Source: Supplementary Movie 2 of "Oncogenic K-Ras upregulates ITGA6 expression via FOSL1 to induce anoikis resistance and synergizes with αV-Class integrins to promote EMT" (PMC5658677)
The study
The authors express oncogenes in MDCK (dog kidney epithelial) cells and study how transformed cells behave within normal polarized epithelium, and the part integrins (receptors for extracellular matrix) play.

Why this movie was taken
To follow, live, individual cells expressing oncogenic K-RasV12 in an otherwise normal cyst. MDCK cells stably expressing H2B-mRFP (red, nuclei) were grown in 3D Matrigel culture into polarized cysts, then exposed to highly diluted lentivirus so that only single cells were transduced. Green is GFP, co-expressed with K-RasV12, and marks the transduced cells. The companion Movie 1 is the GFP-only control. Single panel, spinning disc confocal, 40x air objective. The methods give one image stack every 30 min for 48 h, which fits the 96 frames; no clock is printed. Imaging began about 36 h (methods) or about 3 days (figure legend) after infection. The scale bar is unlabelled; the matching figure gives 50 µm.

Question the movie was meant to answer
How do the green cells behave over time, in number, shape and position, relative to the rest of the cyst?

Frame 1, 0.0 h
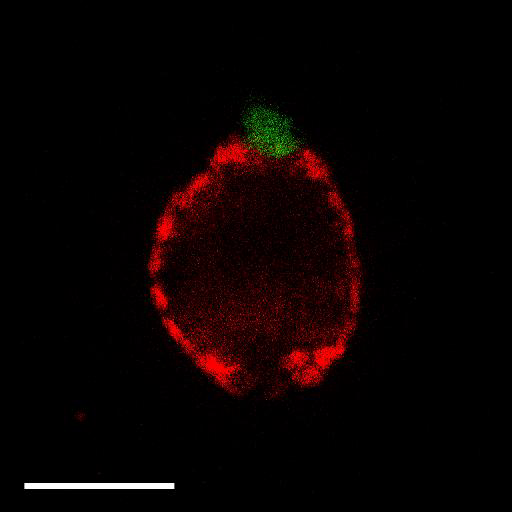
This MDCK cyst is a hollow ball one cell thick, a model of a kidney tubule wall. In such cysts, the cells' apical faces line a fluid-filled lumen, tight and adherens junctions seal them side by side, and basal integrins hold them to the Matrigel outside and help orient their polarity. Here the H2B-mRFP nuclei form a ring, about 72 by 85 µm, around an open lumen; the faint haze inside is probably out-of-focus nuclei, so the normal epithelium looks intact. Most nuclei lie flattened along the wall, as expected if lumen pressure stretches the cells thin. Near the pole opposite the GFP, one nucleus lies on the lumen side of its neighbours, so the layer is locally uneven there.

The experiment puts K-RasV12, locked in its GTP-bound, signalling state, into isolated cells of this finished tissue. In flat MDCK sheets, Ras-transformed cells among normal neighbours are mostly extruded apically (PMC6548300), whereas mutant K-Ras has been reported to redirect extrusion basally, also in cysts (PMC6030118); the movie follows which way such a cell goes here.

One GFP-positive patch, about 20 µm across and probably one cell, sits at one pole. It is already rounded and bulges outward, on the basal, matrix-facing side, while its inner edge still meets the nuclear ring. Oncogene expression has had at least 36 h to act, so this may be an early Ras effect, though a single frame cannot exclude rounding for division or a local irregularity.

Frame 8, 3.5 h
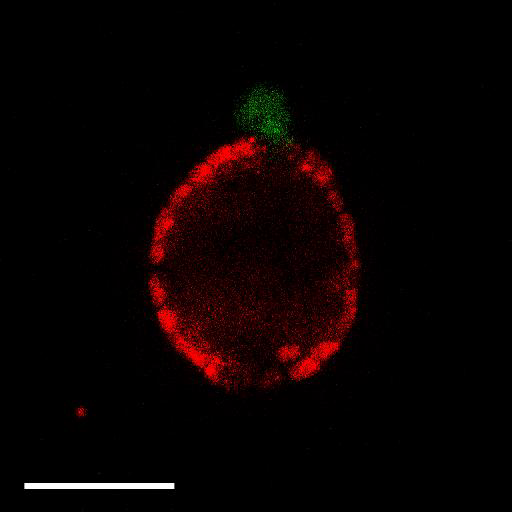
The K-RasV12 cell is moving outward, away from the lumen and into the Matrigel, so its displacement is basal rather than apical. It first stays compact against the wall through about 1 h. From 2 h it lengthens outward, by 2.5-3 h it has a dimmer outer lobe and a brighter inner one, and by 3.5 h most of the GFP lies outside, tapering to a narrow foot at the ring. This would fit a cell body squeezing out while a stalk still holds it. Contractile neighbours may be pushing, or Ras-driven protrusion and altered integrin grip may be pulling; the frames cannot separate these. The two lobes could also be daughters, since no clear H2B-mRFP nucleus shows within the GFP to settle it, and some dimming may be focus.

The normal epithelium keeps its size and open lumen. The pole, slightly peaked at first, becomes rounder, and nuclei on one flank now reach closer to the stalk, so neighbours may be starting to close the wall beneath it.

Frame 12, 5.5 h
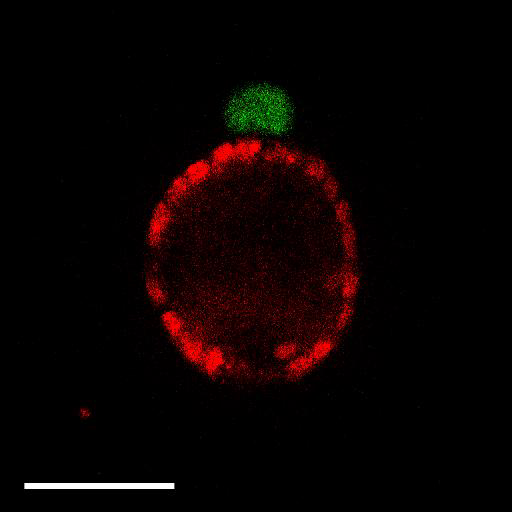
The K-RasV12 cell has now left the epithelial wall and sits on its basal, matrix-facing side. It keeps a narrow foot at the ring through 4 h, but by 4.5 h the foot is drawn in and the GFP forms one round body. The earlier two lobes merging this way favours one cell squeezing out over two daughters. By 5.5 h it has broadened into a dome about 23 µm wide and 17 µm tall, its base against the cyst, so it probably still adheres there or is confined by Matrigel. Brighter GFP suggests more of the cell is in focus; it does not look like a cell dying.

The normal neighbours appear to close the gap: nuclei now nearly meet beneath the cell, while the cyst keeps its size and open lumen. Junctions between them have probably re-formed, as in other epithelial extrusions, though only nuclei are labelled and a thin connection could lie out of plane.

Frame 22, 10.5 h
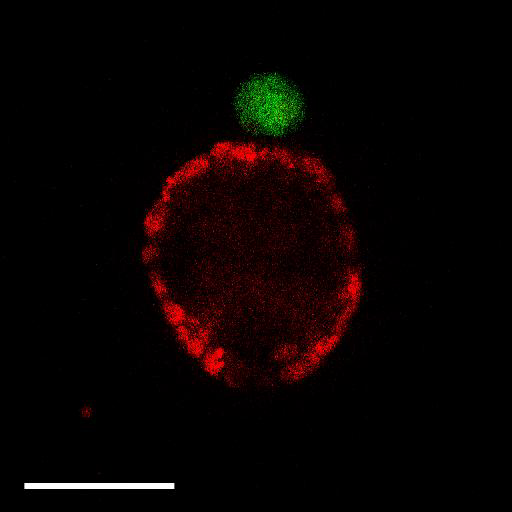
The extruded K-RasV12 cell rounds up and loosens its contact with the cyst, but stays parked on its basal side. From 6.5 to 9.5 h its underside is notched, cupped over a small bump of normal nuclei, which suggests it still adheres there or is pressed against the neighbours by Matrigel. By 10.5 h the notch is gone: the cell is nearly spherical, about 23 by 21 µm, and touches or nearly touches the wall over a narrower base, while the nuclei beneath lie flatter. Weakening adhesion plus cortical tension would round it this way; mitotic rounding is an alternative. GFP persists without blebs or fragments, so it is probably alive, and there is no sign of invasion away from the cyst. It is large for one MDCK cell, so two unresolved cells remain possible.

The normal nuclei stay continuous under it and the lumen stays open, supporting a resealed wall. After the fast exit, this is a slow phase.

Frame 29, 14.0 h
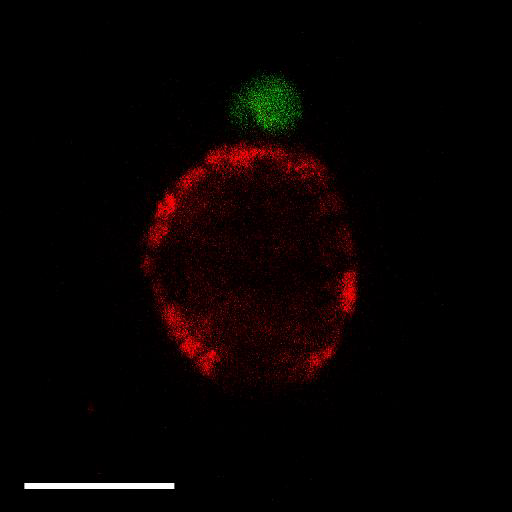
The extruded K-RasV12 cell stays parked on the basal side of the cyst, neither re-entering the wall nor invading the Matrigel, but its surface remains active. Its underside flattens again by 11.5-13 h, rounds at 13.5 h, and by 14 h a dimmer lobe protrudes from one side. The rounding at 10.5 h was therefore one phase of a fluctuating shape, and my reading of steadily weakening adhesion was too strong. Such changes would fit shifting cortical tension and Ras-driven protrusion, though the lobe appears in only one frame and could be a bleb, a second cell or part of the cell entering focus. Staying compact for hours argues against simple mitotic rounding, which usually lasts under an hour in MDCK cells.

The normal nuclei remain continuous beneath it, and the cyst keeps its size and open lumen, supporting a stable, resealed wall. The wider nuclear gap at the opposite pole is probably nuclei leaving the focal plane, since the wall does not collapse.

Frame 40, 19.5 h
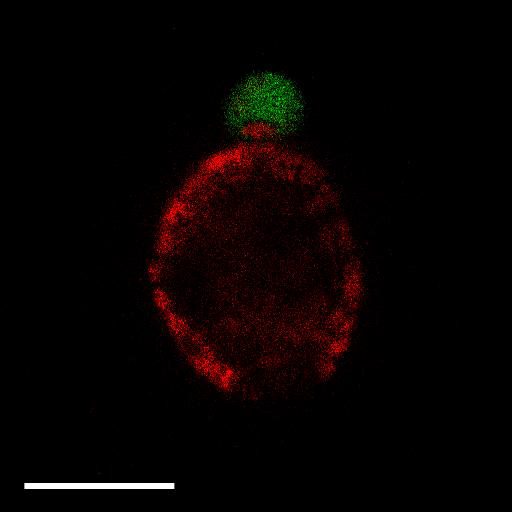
The extruded K-RasV12 cell appears to divide while still lodged on the basal side of the cyst, so it is alive and cycling outside the epithelium. It is round at 15 h. At 16 h the GFP body is about 28 µm long and two-lobed, with a compact bar of H2B-mRFP signal, about 10 by 3 µm, near its centre, as a metaphase plate would look edge-on. At 16.5 h two bright, compact masses about 12 µm apart replace it, lying on either side of its former position along a line at right angles to it, as expected for separating chromosomes. One lies within bright GFP, the other in a dimmer lobe at the underside. Cytokinesis is not resolved, and a dividing neighbour overlapping in depth is not fully excluded, but two K-RasV12 daughters are now the best reading.

H2B-mRFP signal then stays at the underside, within about 5 µm of where that chromatin set arrived, and by 19.5 h a flat nucleus about 11 µm wide indents the GFP. It could be a daughter nucleus, but soluble GFP normally enters nuclei and this one is GFP-poor, so an untransduced neighbour drawn outward remains possible. The bump seen at 6.5-9.5 h may have been similar to the latter.

The lumen stays open and the wall beneath remains continuous, with no visible spread into Matrigel.

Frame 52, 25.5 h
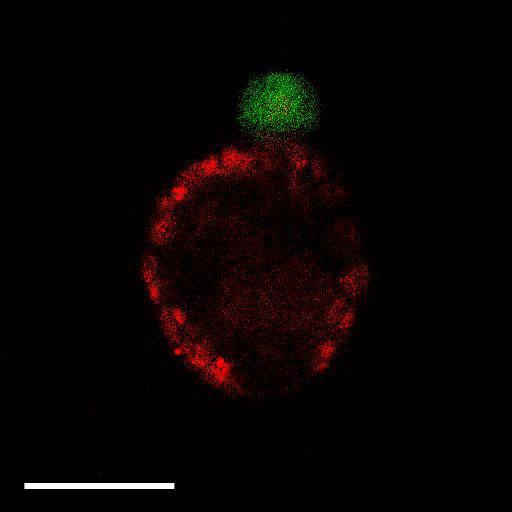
The extruded K-RasV12 cells, probably the two daughters of the 16 h division, stay tethered to the basal side of the cyst and rock over the contact site instead of invading the Matrigel. The GFP body shifts sideways by up to about 9 µm by 23.5 h, then partly returns, and it is briefly two-lobed at 21.5 h. That would fit persistent but weak adhesion with shifting cortical tension. GFP dims at 20.5 and 24.5 h but recovers each time, so this is probably focus, not dying.

The nucleus at the underside at 19.5 h fades by 21.5 h, leaving only a small peak of H2B-mRFP signal up to 24.5 h. Whether daughter or neighbour, it was not steadily drawn outward; it may have turned out of the focal plane or, if a neighbour's, settled back into the wall. By 25.5 h faint H2B-mRFP signal lies centrally within the GFP, probably the nucleus of a K-RasV12 cell.

The lumen stays open. Normal nuclei look more separate by 25.5 h, which could mean slight wall stretching or a changed optical plane.

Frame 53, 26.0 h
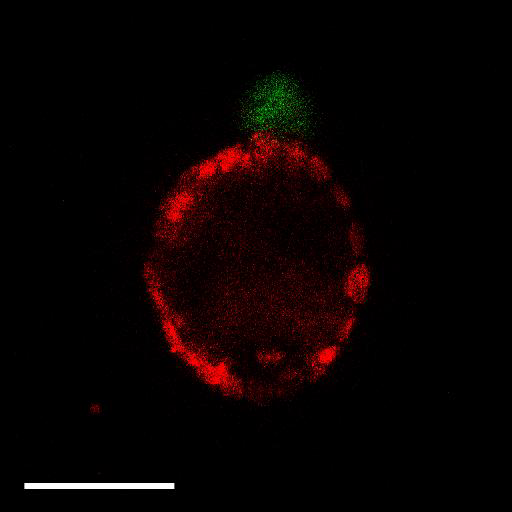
The normal epithelium remains a closed wall around an open lumen. Its H2B-mRFP nuclei again form a nearly complete ring, including directly beneath the K-RasV12 cells and along the flank that looked sparse at 25.5 h. Because the ring filled in within 30 min without the cyst changing size, those gaps were most likely a focus effect, and my suggestion of slight wall stretching loses support.

The same change of plane probably explains why the GFP body looks dimmer and narrower and has lost its faint central H2B-mRFP signal. It is still docked on the basal side, with no sign of invasion.

A bar of H2B-mRFP signal, about 8 µm long, is now sharp on the lumen side of the opposite pole, roughly 14 µm inside the outer edge. A fainter signal lay at about the same place at 20-22 and 25 h, so it has probably come into focus rather than newly formed. MDCK cells round up apically to divide, but an object present for hours, lying parallel to the wall, does not behave like a metaphase plate of a planar division. A shed cell or a tilted nucleus is more likely; it lacks detectable GFP, so it is probably an untransduced cell.

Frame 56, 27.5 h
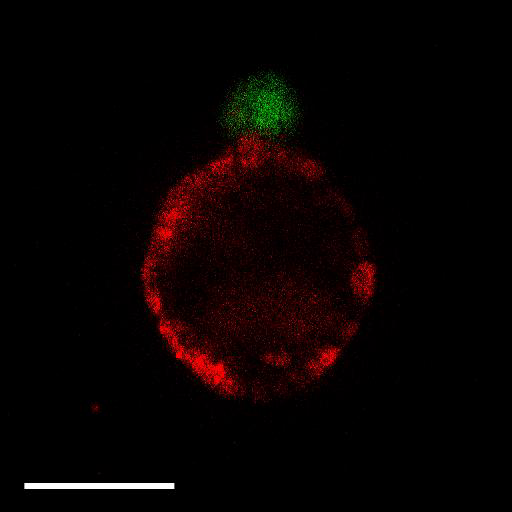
The K-RasV12 cells stay tethered to the basal side of the cyst, and the contact itself looks active. The GFP body moves about 5 µm along the wall, and the H2B-mRFP peak beneath it shifts slightly the same way. At 27 h this peak narrows and reaches into the underside of the GFP; by 27.5 h it is a broader nuclear bump still jutting outward. A normal neighbour probably adheres to the extruded cells and is tugged by them, though overlap in depth could look similar. The bump recalls those at 6.5-9.5 and 19.5 h, so this pulling may come and go without drawing a neighbour out.

The GFP again shows a dimmer side lobe by 27.5 h, as two daughters at different depths would, and its recovered brightness argues against death.

The bar on the lumen side persists without separating into two, which again speaks against a metaphase plate; a tilted nucleus or shed cell fits better. The lumen stays open, with no invasion into Matrigel.

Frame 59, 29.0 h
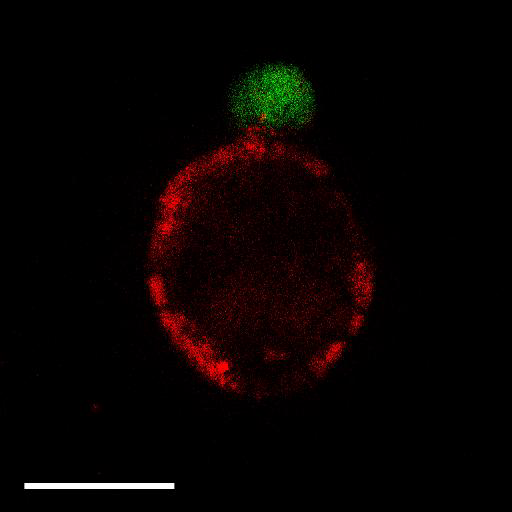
The K-RasV12 cells pull slightly away from the cyst while staying tethered to it. The GFP body slides a few micrometres along the wall through 28.5 h; then, within the last 30 min, it moves outward by about 4 µm. The H2B-mRFP bump beneath it narrows into a thin column reaching the GFP's underside. This supports adhesion to a normal neighbour whose nucleus or shed chromatin is being drawn outward, though a changed optical plane could contribute and one frame cannot show that the stretch will last.

The dimmer side lobe blends into a fuller, more even body about 29 by 23 µm by 29 h, clearly wider than at 10.5 h. Growth of two closely packed daughters would fit; no further division is resolved. Persistent GFP and a compact outline suggest living cells that are not invading.

The normal wall and lumen persist. The lumen-side bar dims but does not split, in keeping with an object drifting in depth rather than a dividing cell.

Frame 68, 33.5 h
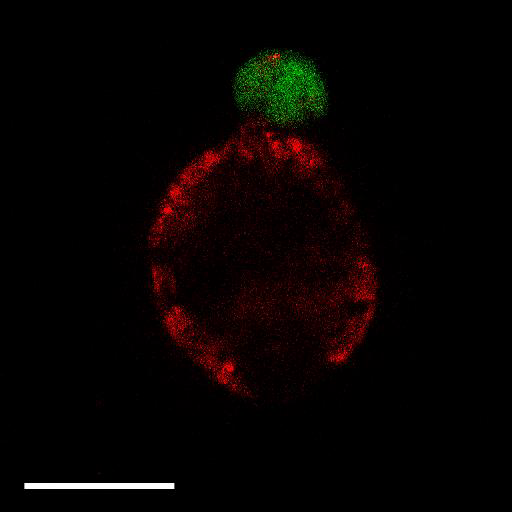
The pair of K-RasV12 cells has edged further from the cyst without breaking away. The GFP body's outer edge advances about 5 µm into the Matrigel, mostly by 32 h, while its underside moves much less, so it has become taller, about 31 by 26 µm. Growth or a shifted optical plane could both contribute. A brighter and a dimmer half recur from 31 h, with a notch between them at 33.5 h, and at 32.5 h faint H2B-mRFP patches lie on opposite sides of the body; both fit at least two cells, as expected after the 16 h division, and no further division is resolved. The compact H2B-mRFP spot at the outer edge at 33.5 h could be condensed chromatin of one cell or a fragment; one frame cannot tell.

The contact keeps remodelling. The nuclear column broadens by 30 h, narrows at 31 h, and at 33 h a nucleus lies against the GFP above a gap in the ring; it then fades, leaving a dim peak. A normal neighbour is probably being pulled outward intermittently, but its exit is not shown.

The lumen stays open, without invasion. The lumen-side bar disappears without visible division.

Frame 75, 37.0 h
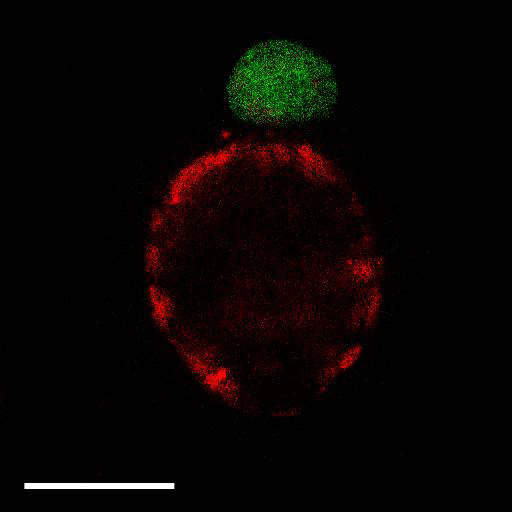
The normal wall relaxes beneath the K-RasV12 cells, suggesting that a tether has slackened or detached. At 35 h the H2B-mRFP peak still reaches a notch in the GFP body's underside; it is lower by 36 h and nearly gone by 37 h, leaving a smoother arc of nuclei and a gap of about 7 µm. A contact may persist in unlabelled cytoplasm or another plane, so separation is not proven. A 2-3 µm H2B-mRFP fleck outside the wall at 36.5-37 h could be chromatin shed as the contact gave way.

The GFP body broadens to about 37 by 28 µm, its lobes blending into a dome. About three faint H2B-mRFP patches lie round its edge at 37 h, so the pair may have become a small cluster of three or more cells, although irregular nuclei cut by one plane could also look this way. No mitotic figure or invasion is visible.

The lumen stays open. The cyst is now about 79 µm wide, against about 72 µm in the first hours, so it has probably expanded slowly, though a shifting optical plane may contribute. The lumen-side bar reappears at 36-36.5 h, so its earlier loss was probably a focus effect.

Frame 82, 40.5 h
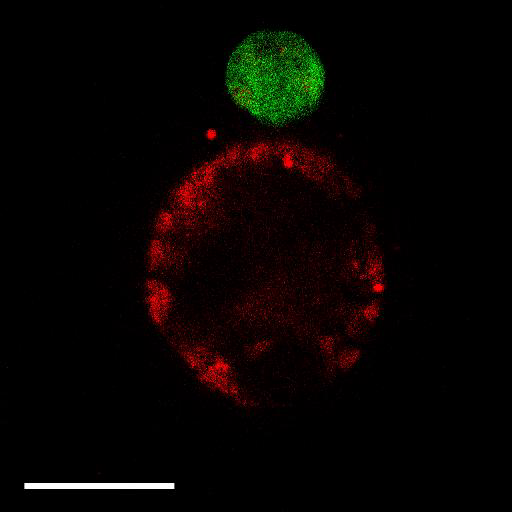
The K-RasV12 cluster rounds up and stays parked just outside the basal side of the wall. The GFP body is mostly broad, up to about 38 µm wide, through 39 h, then becomes nearly spherical, about 34 by 32 µm, by 39.5-40.5 h. With no H2B-mRFP column to the wall and a gap of about 5 µm, this would fit a slackened tether and cells compacting together under shared cortical tension. Uneven brightness, a dim side lobe at 40 h and several separate faint H2B-mRFP patches inside support a small cluster, though no further division is resolved. It shows no invasion or death.

The normal wall stays continuous beneath it, with the lumen open and the cyst size stable. Compact 3-4 µm H2B-mRFP spots persist in one flank from 37.5 h and beneath the GFP from about 39 h. They are too small for metaphase plates and are probably condensed chromatin from dying normal cells. The outer fleck persists too, shifting sideways near 40 h; since similar spots arise away from the contact, my link to a broken tether weakens.

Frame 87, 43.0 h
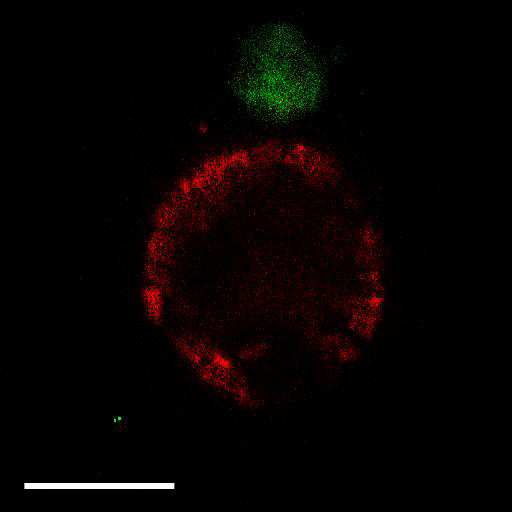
The K-RasV12 cluster stays a compact ball outside the basal wall, and its cells probably rearrange within it. It remains about 32-36 µm across through 42.5 h while faint H2B-mRFP patches and GFP mottling change place inside, which supports a cluster turning or reshuffling, although no further division is resolved. The gap to the wall widens slightly, from about 5 to 7 µm by 42.5 h, so the cluster is not re-entering, and such a small change is not clear migration away.

By 43 h GFP drops within one frame and the outline softens, with a faint haze at one side. Earlier dimming recovered, so a shift out of focus is likeliest, but GFP leaking from dying cells is also possible.

The normal wall stays continuous and the lumen open. Beneath the cluster, the condensed H2B-mRFP spot elongates across the wall by 41.5 h, then appears as two spots by 42.5 h, with one nearer the basal edge. Unlike separating daughter chromosomes, these lie along the elongated spot's own axis, so fragmenting chromatin, perhaps being pushed outward, fits better.

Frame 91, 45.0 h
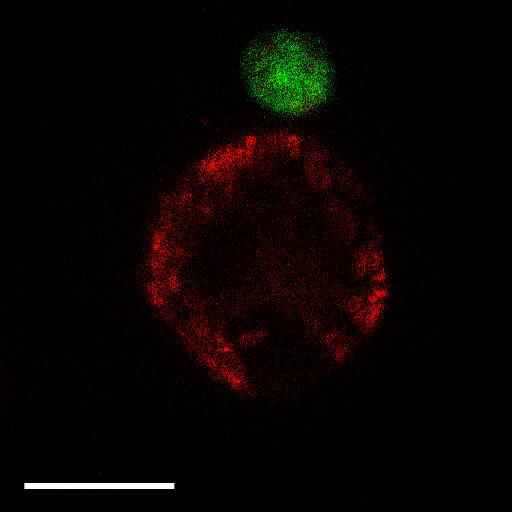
The K-RasV12 cluster is still a living, cohesive ball outside the basal wall, and its cells probably keep rearranging. GFP recovers from 43.5 h and is bright and sharp-edged by 45 h, so the drop at 43 h was most likely focus, and leakage from dying cells now looks unlikely. The body broadens briefly to about 36 by 29 µm at 44 h, then rounds back to about 31 by 29 µm by 45 h, while faint H2B-mRFP patches inside change place. Cells shifting around one another under shared cortical tension would fit; no further division is resolved. A gap of about 5-8 µm to the wall persists, without invasion or re-entry.

The normal wall stays continuous beneath it and the lumen open. The paired H2B-mRFP spots blur by 44 h, but at 45 h two compact spots are again seen in the wall, now about 15 µm apart along it. They are probably condensed chromatin moving in and out of focus, and one may be new; none is seen leaving the wall, so my idea of chromatin being pushed outward loses support. The lumen-side bar persists unsplit.

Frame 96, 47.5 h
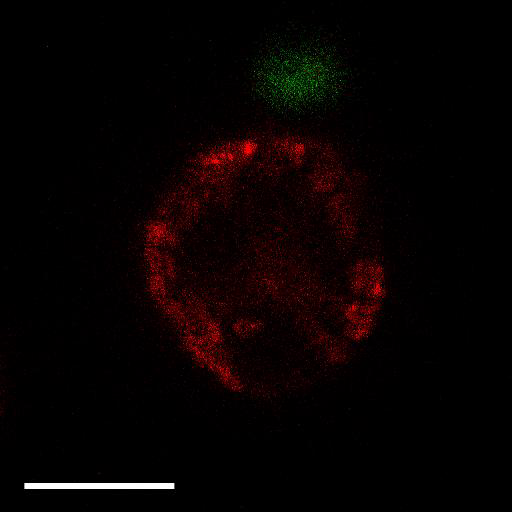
The K-RasV12 cluster remains a compact body outside the basal wall, and probably turns or drifts through the focal plane. GFP drops by 45.5 h and partly recovers at 46-47 h, when one half is bright and the other dim, then fades to a soft-edged patch by 47.5 h. Wall nuclei stay visible throughout, so the cluster probably moves in depth relative to the cyst. The earlier recoveries argue against lysis, but this last dimming cannot be followed further. The gap to the wall has widened to about 9-10 µm at 46-47.5 h; the fainter, blurred edge exaggerates this, but the gap was smaller at similar brightness at 43.5 h, so the cluster has probably moved a little further out.

The normal wall stays closed around an open lumen, with compact H2B-mRFP spots still in it beneath the cluster, and the lumen-side bar persists unsplit.

Over the whole movie, GFP-positive material leaves the epithelium basally within about 5.5 h and enlarges from about 20 to 30 µm, without visible invasion or re-entry. The division seen at 16-16.5 h, followed by growth and perhaps further unseen divisions, can explain the enlargement. In the companion GFP-only movie the marked cell stays flat within the wall for the whole recording, which supports a role for K-RasV12 in the exit, though each movie shows one cyst.

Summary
In an MDCK cyst, polarized cells enclose a fluid-filled lumen; known work shows that junctions join neighbours and basal integrins grip the matrix. Here a GFP-marked K-RasV12 patch, probably one cell, already bulges basally at 0 h. By 3.5 h it tapers to a narrow foot, and by 4.5-5.5 h it lies outside the wall as normal nuclei draw together beneath it, suggesting resealing. Contractile neighbours, Ras-driven protrusion or altered integrin grip could drive this exit; the movie cannot separate them. Mutant K-Ras has been reported to redirect extrusion basally in MDCK cysts (PMC6030118).

The extruded cell then very probably divides outside the wall: a bar of condensed H2B-mRFP signal at 16 h is replaced at 16.5 h by two masses 12 µm apart, at right angles to the bar. The GFP body stays beside the cyst, changing shape. Nuclear peaks reach its underside intermittently (6.5-9.5, 19.5, 27-35 h), suggesting weak tethering, and flatten by 37 h. The body enlarges, with several faint H2B-mRFP patches inside, and becomes a compact ball by 40.5 h, a few micrometres from the wall. Normal nuclei keep enclosing an open lumen throughout, and the cyst widens from about 72 to 80 µm. At 47.5 h GFP is dim and blurred, probably through a focus change, though this cannot be followed further.

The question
The movie answers much of it. Position is clear: GFP-positive material leaves basally between 0 and 5.5 h, remains outside (14, 27.5, 37, 47.5 h), and neither visibly re-enters nor disperses into Matrigel. Shape is fairly clear: compact, elongated with a foot (3.5 h), then round, domed or two-lobed, and finally a larger rounded body (about 20 µm at the start, 37 by 28 µm at 37 h, roughly 30 µm later). Number rises: one cell probably becomes two at 16-16.5 h, and about three H2B-mRFP patches at 37 h suggest a small cluster, but later divisions are not resolved and one optical plane cannot give a count. In the GFP-only control movie the marked cell stays flat in the wall throughout, so K-RasV12 is the likely cause of the exit; one cyst of each kind cannot show how often it happens.

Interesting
1. The K-RasV12 cell appears to complete chromosome separation outside the epithelium (16-16.5 h), and the GFP body then enlarges with shifting H2B-mRFP patches (37-45 h). Basal extrusion did not stop its cycle. Fairly sure of the division, less sure of later ones, because growth or focus could contribute. Count nuclei in 3D, with EdU and a caspase reporter, with and without integrin-blocking antibody.

2. Normal nuclei repeatedly peak beneath the GFP body (27.5, 35 h), then flatten. The extruded cells may keep adhering to neighbours and pulling on them. Moderately sure, since overlap in depth could mimic this, and the nucleus at 19.5 h could be a daughter's. Test with membrane and E-cadherin reporters in full stacks, then laser-cut the contact.

3. An apparently GFP-negative H2B-mRFP bar lies on the lumen side of the opposite pole: faint at 20-22 h, sharp about 14 µm inside the outer edge at 26-27.5 h, and about 10 µm deeper by 47.5 h, never splitting. If these are the same object, a normal cell may have been shed into the lumen, opposite to the K-RasV12 exit. Low confidence, as it is lost at times and the plane changes. Track it in 3D with apical and caspase markers, comparing control cysts.

